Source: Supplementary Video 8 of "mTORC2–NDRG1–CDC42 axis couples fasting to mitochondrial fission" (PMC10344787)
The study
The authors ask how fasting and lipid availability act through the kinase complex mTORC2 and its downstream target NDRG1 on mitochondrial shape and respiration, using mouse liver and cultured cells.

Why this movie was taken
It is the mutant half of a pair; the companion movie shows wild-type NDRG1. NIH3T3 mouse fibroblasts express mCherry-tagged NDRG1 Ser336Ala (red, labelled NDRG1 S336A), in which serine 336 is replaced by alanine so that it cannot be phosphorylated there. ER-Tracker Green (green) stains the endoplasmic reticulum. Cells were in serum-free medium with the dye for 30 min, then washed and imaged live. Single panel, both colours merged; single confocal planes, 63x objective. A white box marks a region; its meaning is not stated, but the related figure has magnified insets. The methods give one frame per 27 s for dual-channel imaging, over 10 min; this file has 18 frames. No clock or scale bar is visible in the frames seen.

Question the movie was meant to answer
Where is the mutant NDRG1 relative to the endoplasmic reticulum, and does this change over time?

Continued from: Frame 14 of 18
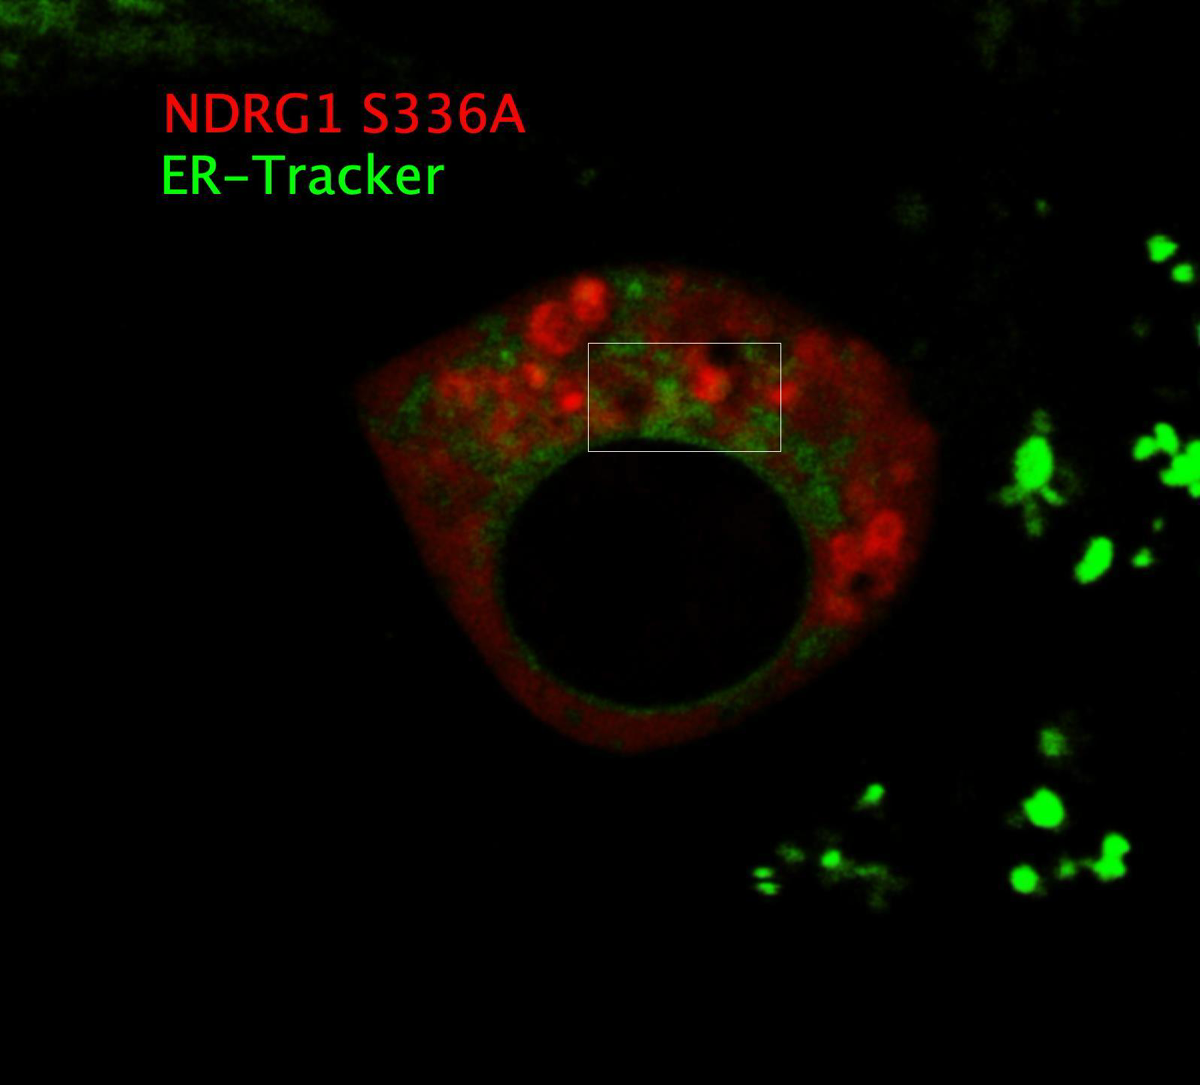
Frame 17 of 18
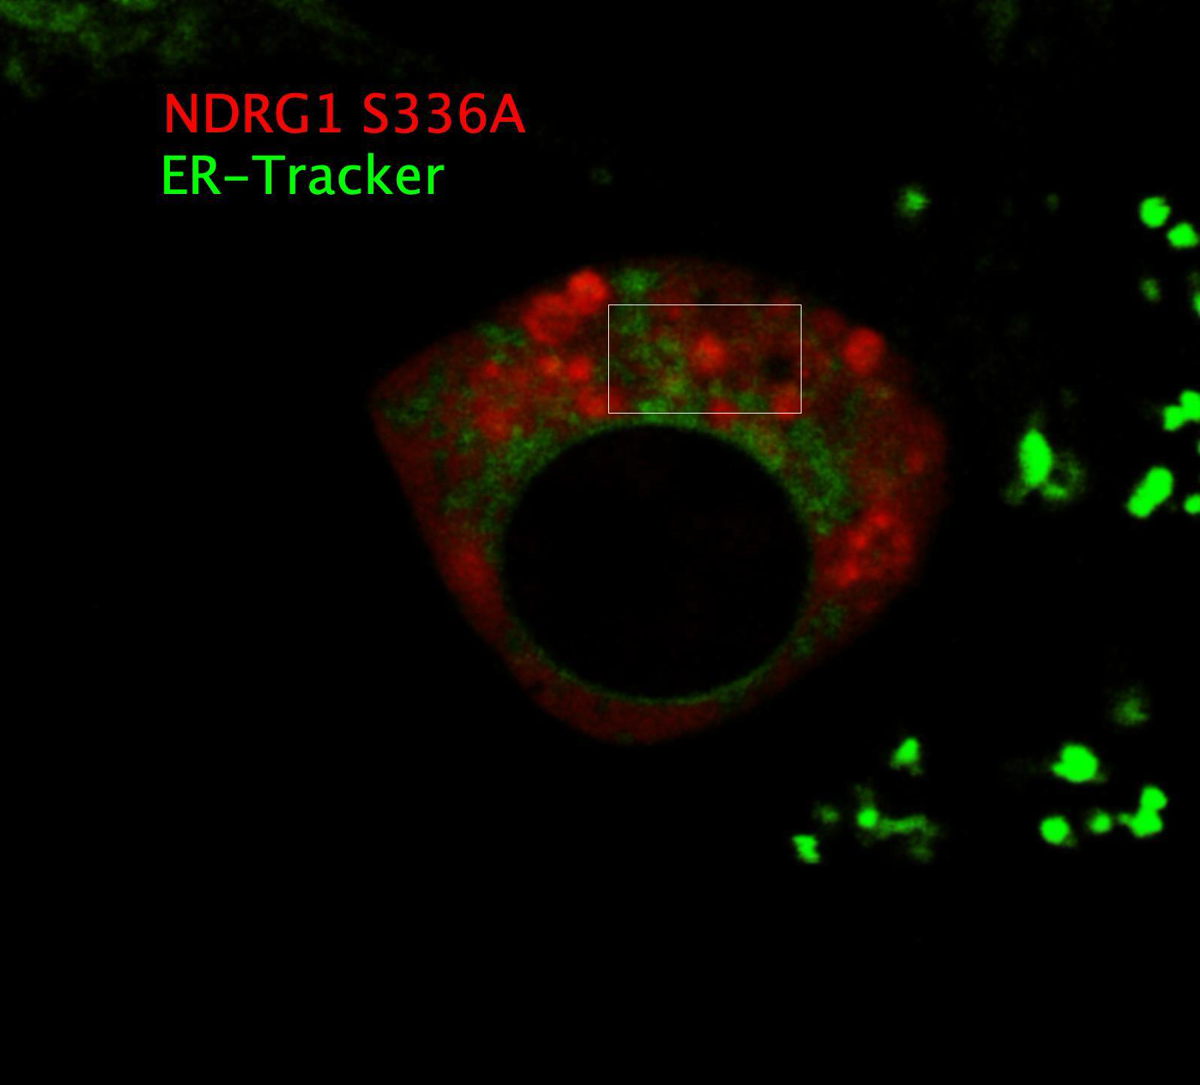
Mutant NDRG1 in the boxed body loses close contact with ER over these ~80 s. Overlap stays at most a faint trace, and the nearest strong ER patches, toward the nucleus and along the flank, no longer touch the body but leave a gap of about a fifth to a quarter of its width. By the end the body is smaller and dimmer, so it is probably slipping partly out of plane as ER shifts around it. The droplet-like void presses against it for two frames and then separates, so neither neighbour is a lasting attachment in this plane.

The nuclear-flank cluster packs together, spreads into discrete units, then regroups around a dim centre, supporting clustered vesicles over one condensate. At the near shoulder, the paired bodies stay pressed together without clear fusion. At the other shoulder a small body becomes a large, bright one within one frame, more likely moving into the plane than assembling so fast.

The dye-loaded clump nearest the cell mostly stays put while others advance, so my idea of one neighbour moving as a unit was too simple.

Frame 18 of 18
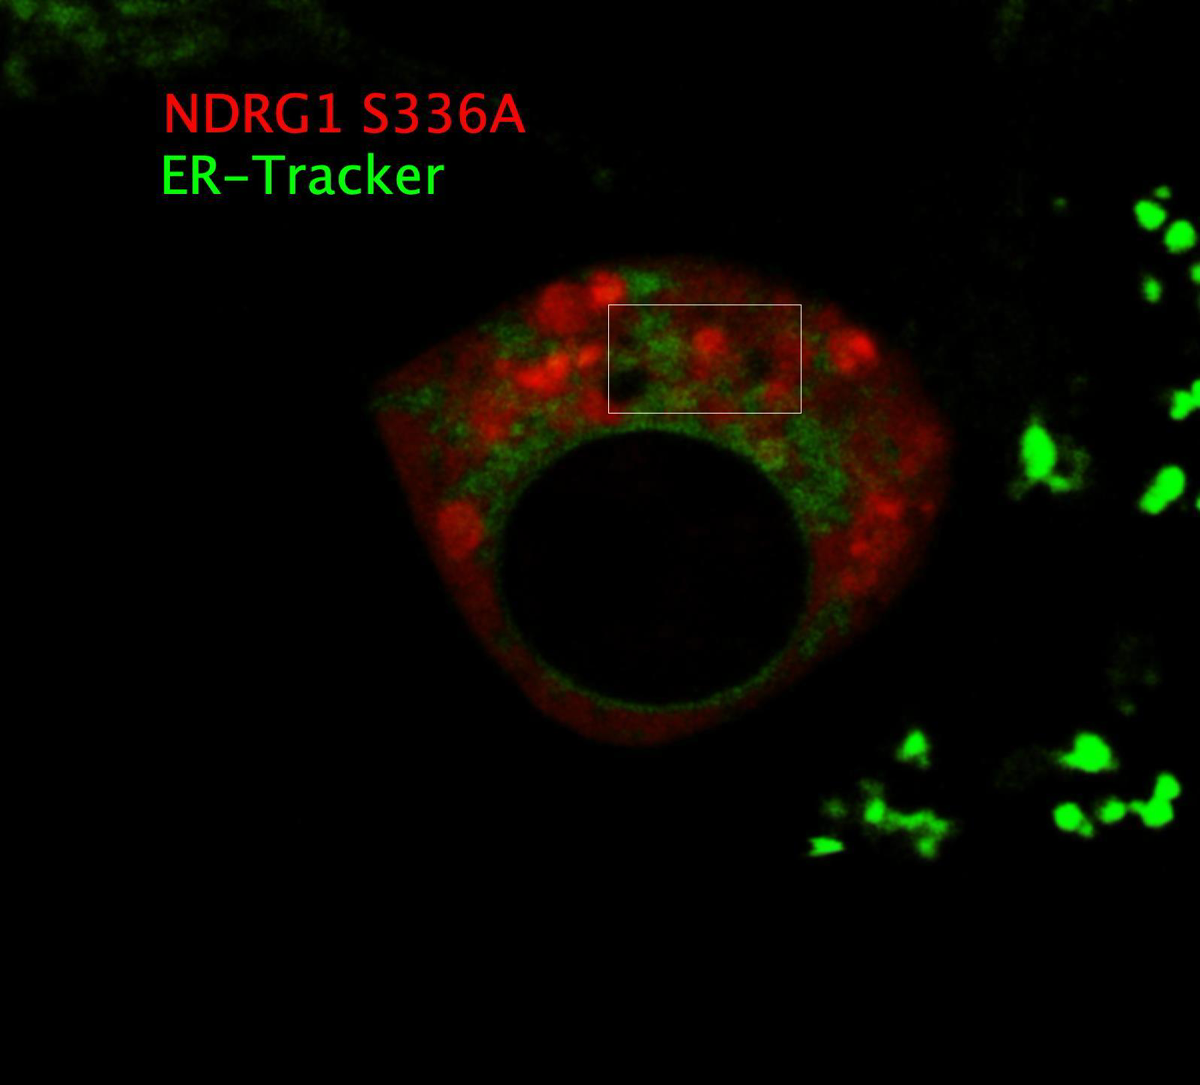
Mutant NDRG1 ends the movie mostly in mobile bodies between and beside ER patches rather than spread along the ER, where its diffuse signal is weaker than elsewhere in the cytosol. Over this last ~27 s the boxed body stays compact and mutant-dominated, with ER a short gap away on its flank and no clear overlap. The void beside it shrinks, while another opens near the nuclear envelope, so voids come and go in this plane as the ER persists nearby.

The paired shoulder bodies shift together but remain distinct, so they may be docked, and fusion is still not shown. The nuclear-flank cluster loosens again, and a rounded body appears on the opposite flank, where mutant signal had been diffuse, probably by entering the plane.

Across about 7.7 min, blocking Ser336 phosphorylation did not abolish proximity to ER, but overlap was limited, intermittent and absent from the boxed body at the end. Whether phosphorylation strengthens or prolongs contact requires the wild-type comparison and quantification across cells; effects on mitochondria remain unseen here.

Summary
NDRG1 is a mainly cytosolic protein that, in this study, acts downstream of mTORC2 in nutrient control of mitochondria. In other work, ER contacts mark mitochondrial division sites (PMC3654481), which is why its position relative to ER matters. Here the S336A mutant, which cannot be phosphorylated at that site, fills the cytosol of one fibroblast, stays out of the nucleus and concentrates in rounded bodies. At 0 min these lie mostly beside or between ER patches, with a few overlaps. The boxed body overlaps ER for about the first minute, is mutant-dominated with ER touching it from about 1.4 min, regains mixed signal at about 3.6–4.5 min, and loses it by 5.9 min; at the end a small gap separates it from the nearest strong ER. Other bodies split into units, open into rings or regroup within tens of seconds, probably as vesicle clusters move through the single plane. The perinuclear ER changes less and remains continuous with the nuclear envelope. Mitochondria are unlabelled, so division and respiration cannot be judged.

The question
The movie answers partly. Mutant NDRG1 is mostly cytosolic and in mobile bodies near ER, rather than distributed along it; its diffuse signal is weaker where ER is strongest. Its overlap with ER changes: the boxed body overlaps in frames 1–3, shows little or only a trace in frames 4–8, overlaps again in frames 9–11, fades through frames 12–13, and has no clear overlap in frames 14–18. Losing Ser336 phosphorylation does not abolish proximity, while direct overlap is limited and intermittent. The companion wild-type cell looks similar in this respect: its NDRG1 also sits in mobile bodies among ER, and its main boxed body starts with mixed signal and ends mutually distinct from ER. In both cells the ER-Tracker level in NDRG1-rich bodies, relative to the rest of the cytoplasm, falls by roughly a third or more while the ER stays bright. The late loss of overlap therefore cannot be credited to the mutation; dye leaving the bodies could contribute. One cell per form, one plane and 27 s sampling cannot establish binding or contact duration, so whether the mutation weakens or shortens contact needs quantification across cells.

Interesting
Several mutant-rich bodies show dim centres (frames 6 and 14). NDRG1 may coat endosomes, or mCherry may persist inside lysosomes, as it does in other work (PMC3931630). In other cells NDRG1 binds recycling endosomes through Rab4a, and its fractions lack the lysosomal marker LAMP1 (PMC1952073), which favours endosomes. I am moderately confident these are vesicles, but not of their type; Rab and LAMP1 markers, endogenous tagging and fast z-stacks would test this.

The bodies, voids and most ER patches crowd one side of the nucleus, while the thin opposite rim holds mainly diffuse mutant protein. The asymmetry is clear, and nucleus and cell body shift together by about a quarter of a nuclear diameter, partly toward the crowded side, while distant ER stays still. This could reflect polarity around the centrosome, which is a guess; centrosome and Golgi markers plus nocodazole would test it.

Very bright ER-Tracker clumps outside the expressing cell move largely in the same direction as that cell, and the nearest goes about twice as far as the nucleus, though they do not move as a rigid unit. They may be dye-loaded compartments in a migrating neighbour. I am fairly confident they are not ordinary reticular ER, but unsure whether they are living organelles or remnants. A membrane marker, a genetically encoded ER marker and a lysosomal dye would distinguish these.

